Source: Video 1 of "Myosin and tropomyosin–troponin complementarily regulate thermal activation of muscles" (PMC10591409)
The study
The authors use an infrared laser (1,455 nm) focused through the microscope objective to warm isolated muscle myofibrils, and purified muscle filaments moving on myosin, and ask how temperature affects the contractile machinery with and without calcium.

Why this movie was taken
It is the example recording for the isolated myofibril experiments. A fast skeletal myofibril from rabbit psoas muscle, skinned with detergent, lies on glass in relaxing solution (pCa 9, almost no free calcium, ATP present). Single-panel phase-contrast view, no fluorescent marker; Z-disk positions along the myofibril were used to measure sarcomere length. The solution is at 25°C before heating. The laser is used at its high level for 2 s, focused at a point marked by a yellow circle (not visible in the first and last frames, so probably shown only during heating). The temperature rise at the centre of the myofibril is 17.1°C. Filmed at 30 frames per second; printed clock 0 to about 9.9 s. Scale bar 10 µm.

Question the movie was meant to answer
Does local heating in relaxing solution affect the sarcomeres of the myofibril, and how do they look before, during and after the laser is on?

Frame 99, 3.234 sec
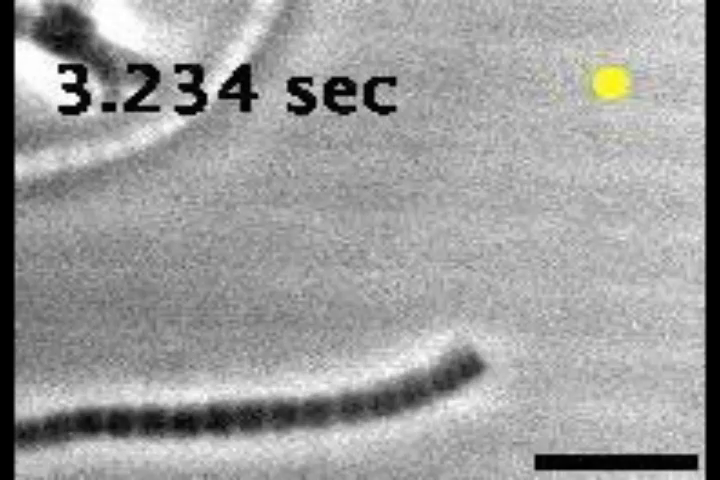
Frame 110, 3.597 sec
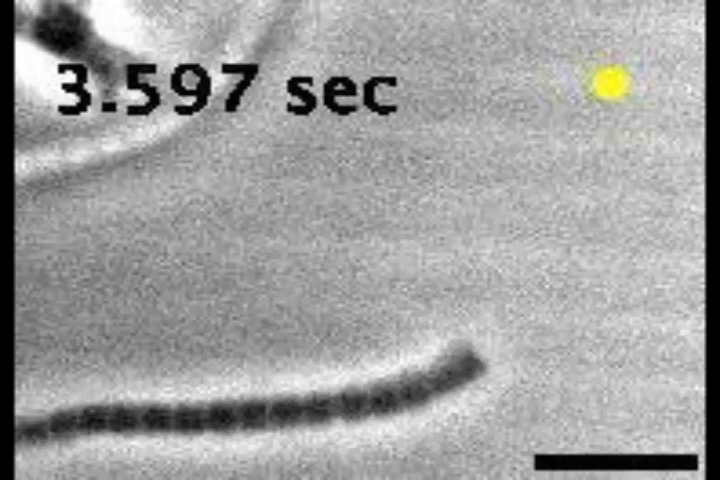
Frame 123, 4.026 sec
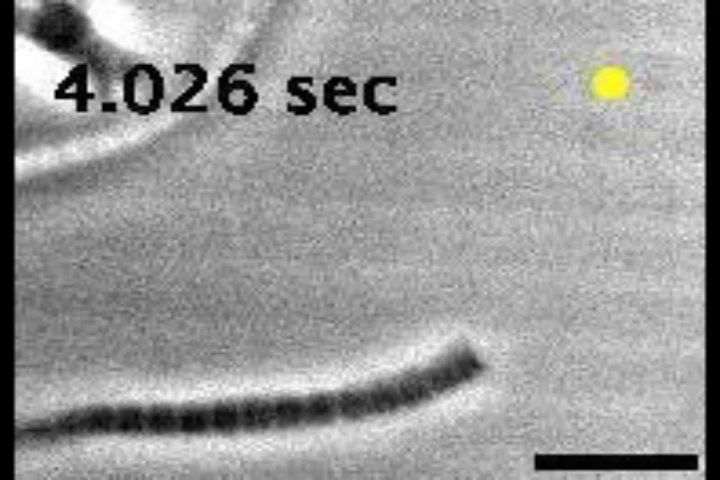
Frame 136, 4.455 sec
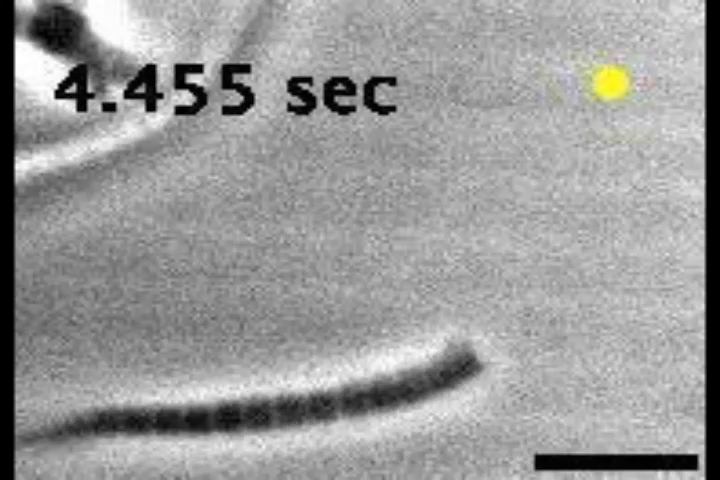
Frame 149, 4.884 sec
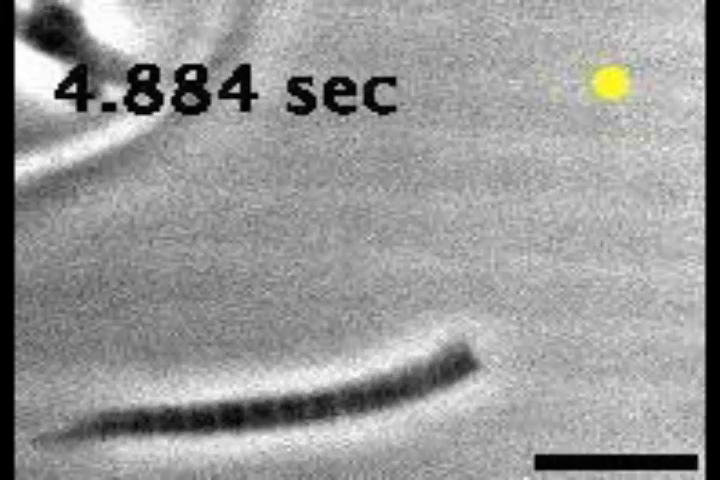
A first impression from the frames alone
Ordered, warmth-dependent sarcomere shortening with almost no calcium. Seen: the mean sarcomere repeat is steady at about 1.89 µm for 3.1 s. It falls to about 1.72 µm while the laser marker is on, stops falling when the marker goes, and partly re-lengthens at once. The bands stay regular, with no wave or clump. Established: at pCa 9 with ATP, troponin and tropomyosin should block productive myosin binding. Inference: warmth partly loosens that block, and the block returns on cooling. The link to laser on and off argues against calcium contamination, ATP loss or irreversible heat damage as the main cause. The movie cannot say whether thin-filament regulation or thick-filament head state is the heat sensor.

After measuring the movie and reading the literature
Warming shortens muscle units without added calcium
Warming one rabbit muscle fibril by about 17°C for two seconds, with almost no calcium present, shortened all ten measured contractile units by about 9%, and cooling lengthened them only about halfway back; the paper already reports this shortening and its reversal.

The deciding tests for the cause, a myosin inhibitor, stronger chelation or troponin exchange, are in none of the movies, so the mechanism is untested in this recording. The observation itself is right, and it is the paper's own headline.

In Video 1 I followed eleven Z-disks, ten sarcomeres, along the bent axis of one myofibril. Their mean repeat holds at 1.92 µm, falls to 1.75 µm while the laser marker is on, and turns round within a few frames when it goes. Ten of ten sarcomeres shorten, by 7 to 12%, while the spread between them hardly changes. The same calculation before heating gives 0 of 40 changes above 0.05 µm. By the end 45% of the shortening remains. The absence of a wave holds only by eye: single onsets are too noisy to exclude one quicker than about 0.7 s.

Optics cannot explain it. The background darkens within a few frames of laser-on, whereas spacing ramps over two seconds; the step at onset is at most about 0.013 µm. Up to a quarter of the fast rise at laser-off might still be optical.

The best reading is calcium-independent thermal activation of actomyosin. Support comes from companion movies: at pCa 9 thin filaments move more during heating in three of four, and hardly at all in the low-heating one. In two of the three some extra change persists afterwards, and the index includes brightness steps. The paper's table adds that bare actin slides at 23°C while regulated filaments do not, and that they converge near 40°C. That favours the first reader's idea that warmth loosens the tropomyosin-troponin block. But the temperature dependence also changes strongly with the type of myosin, so the block is not the whole story. The reader's argument that laser coupling excludes calcium is weak, since a heat-raised calcium sensitivity would follow the laser too; the 10 mM EGTA is the better argument.

The source states the result in its abstract, shows this myofibril in Fig. 1C and pools 41 in Fig. 1D. This example is a strong responder: 0.175 µm at the end of heating, against a group mean of 0.05 and a highest plotted value of about 0.12 near 42°C; averaging over most of the pulse could reconcile them. The straight ramp without plateau means that the size depends on when it is read, and "reversible" is partial here. The nearest outside work, a review by the same group, describes blebbistatin-sensitive heating contraction in heart cells. What is left as new is a time course in one myofibril, so I score it low.

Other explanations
(1) Optical change: under 3% as main cause. Background falls from 187 to 178 within about 6 frames at laser-on; the spacing step at onset is at most about 0.013 µm, under 8% of the drop. If equal at laser-off, up to about a quarter of the fast 0.056 µm rise could be optical. Tilt alone would need about 24° (inference). (2) Residual calcium or warm-raised calcium sensitivity: about 5%; 10 mM EGTA and the authors' statement of minimal effect on free calcium speak against it; the laser coupling does not, since such an effect would follow the laser too. (3) Passive elasticity: about 3%; PMC5983754 calls resting tension largely temperature-insensitive. (4) Heat damage: not the part that reverses, but possible for the 45% that remains; friction on glass, named by the authors, or slow relaxation are alternatives, untested. (5) Thick-filament head state as main sensor: about 20%; Video 1 cannot separate it. On β-cardiac myosin the same skeletal thin filaments have Q10 30 rather than 8.2, so myosin clearly matters.

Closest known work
Nearest: PMC10591409 (source, opened): same recording, same result, same proposed cause. Left as new: only the within-pulse time course of one myofibril. Nearest outside it: PMC7179743 (review by the same group, opened by passages): calcium-independent, blebbistatin-sensitive heating contraction in heart cells and thin-filament sliding at pCa 9; differs in preparation. PMC5983754 (Ranatunga review, opened by passages): relaxed psoas fibres do not respond to a 10 to 15°C jump, and stretched resting muscle shows heat contracture at high temperature; differs in range and in measuring tension. PMC7802359 (opened by passages): in relaxed rabbit psoas warmth favours the ordered OFF thick filament, which speaks against simple heat release of heads; X-ray, no shortening. PMC6829559: search abstract only. Oyama 2012, Ranatunga 1994 and Ishii 2019a: known only as cited, not opened.

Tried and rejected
Drift: the scale bar is an overlay and uninformative; registration on the debris fails because it deforms. Shortening only at the tip: rejected, 10 of 10 shorten. Per-sarcomere onset timing as a wave test: too noisy (frames 85-107). Plateau test: quadratic no better than linear. Fluorescence in V2 and V7 as a thermometer: fast drop with a slow tail, confounded by bleaching and movement, so I do not claim that temperature was flat during the ramp. Commentary PMC10630095 could not be opened. V5, V6 and V8 not opened. First draft put the Tm-Tn part at 75%; lowered to 65% because Fig. 3 shows a strong myosin dependence and PMC7802359 leaves head state open.

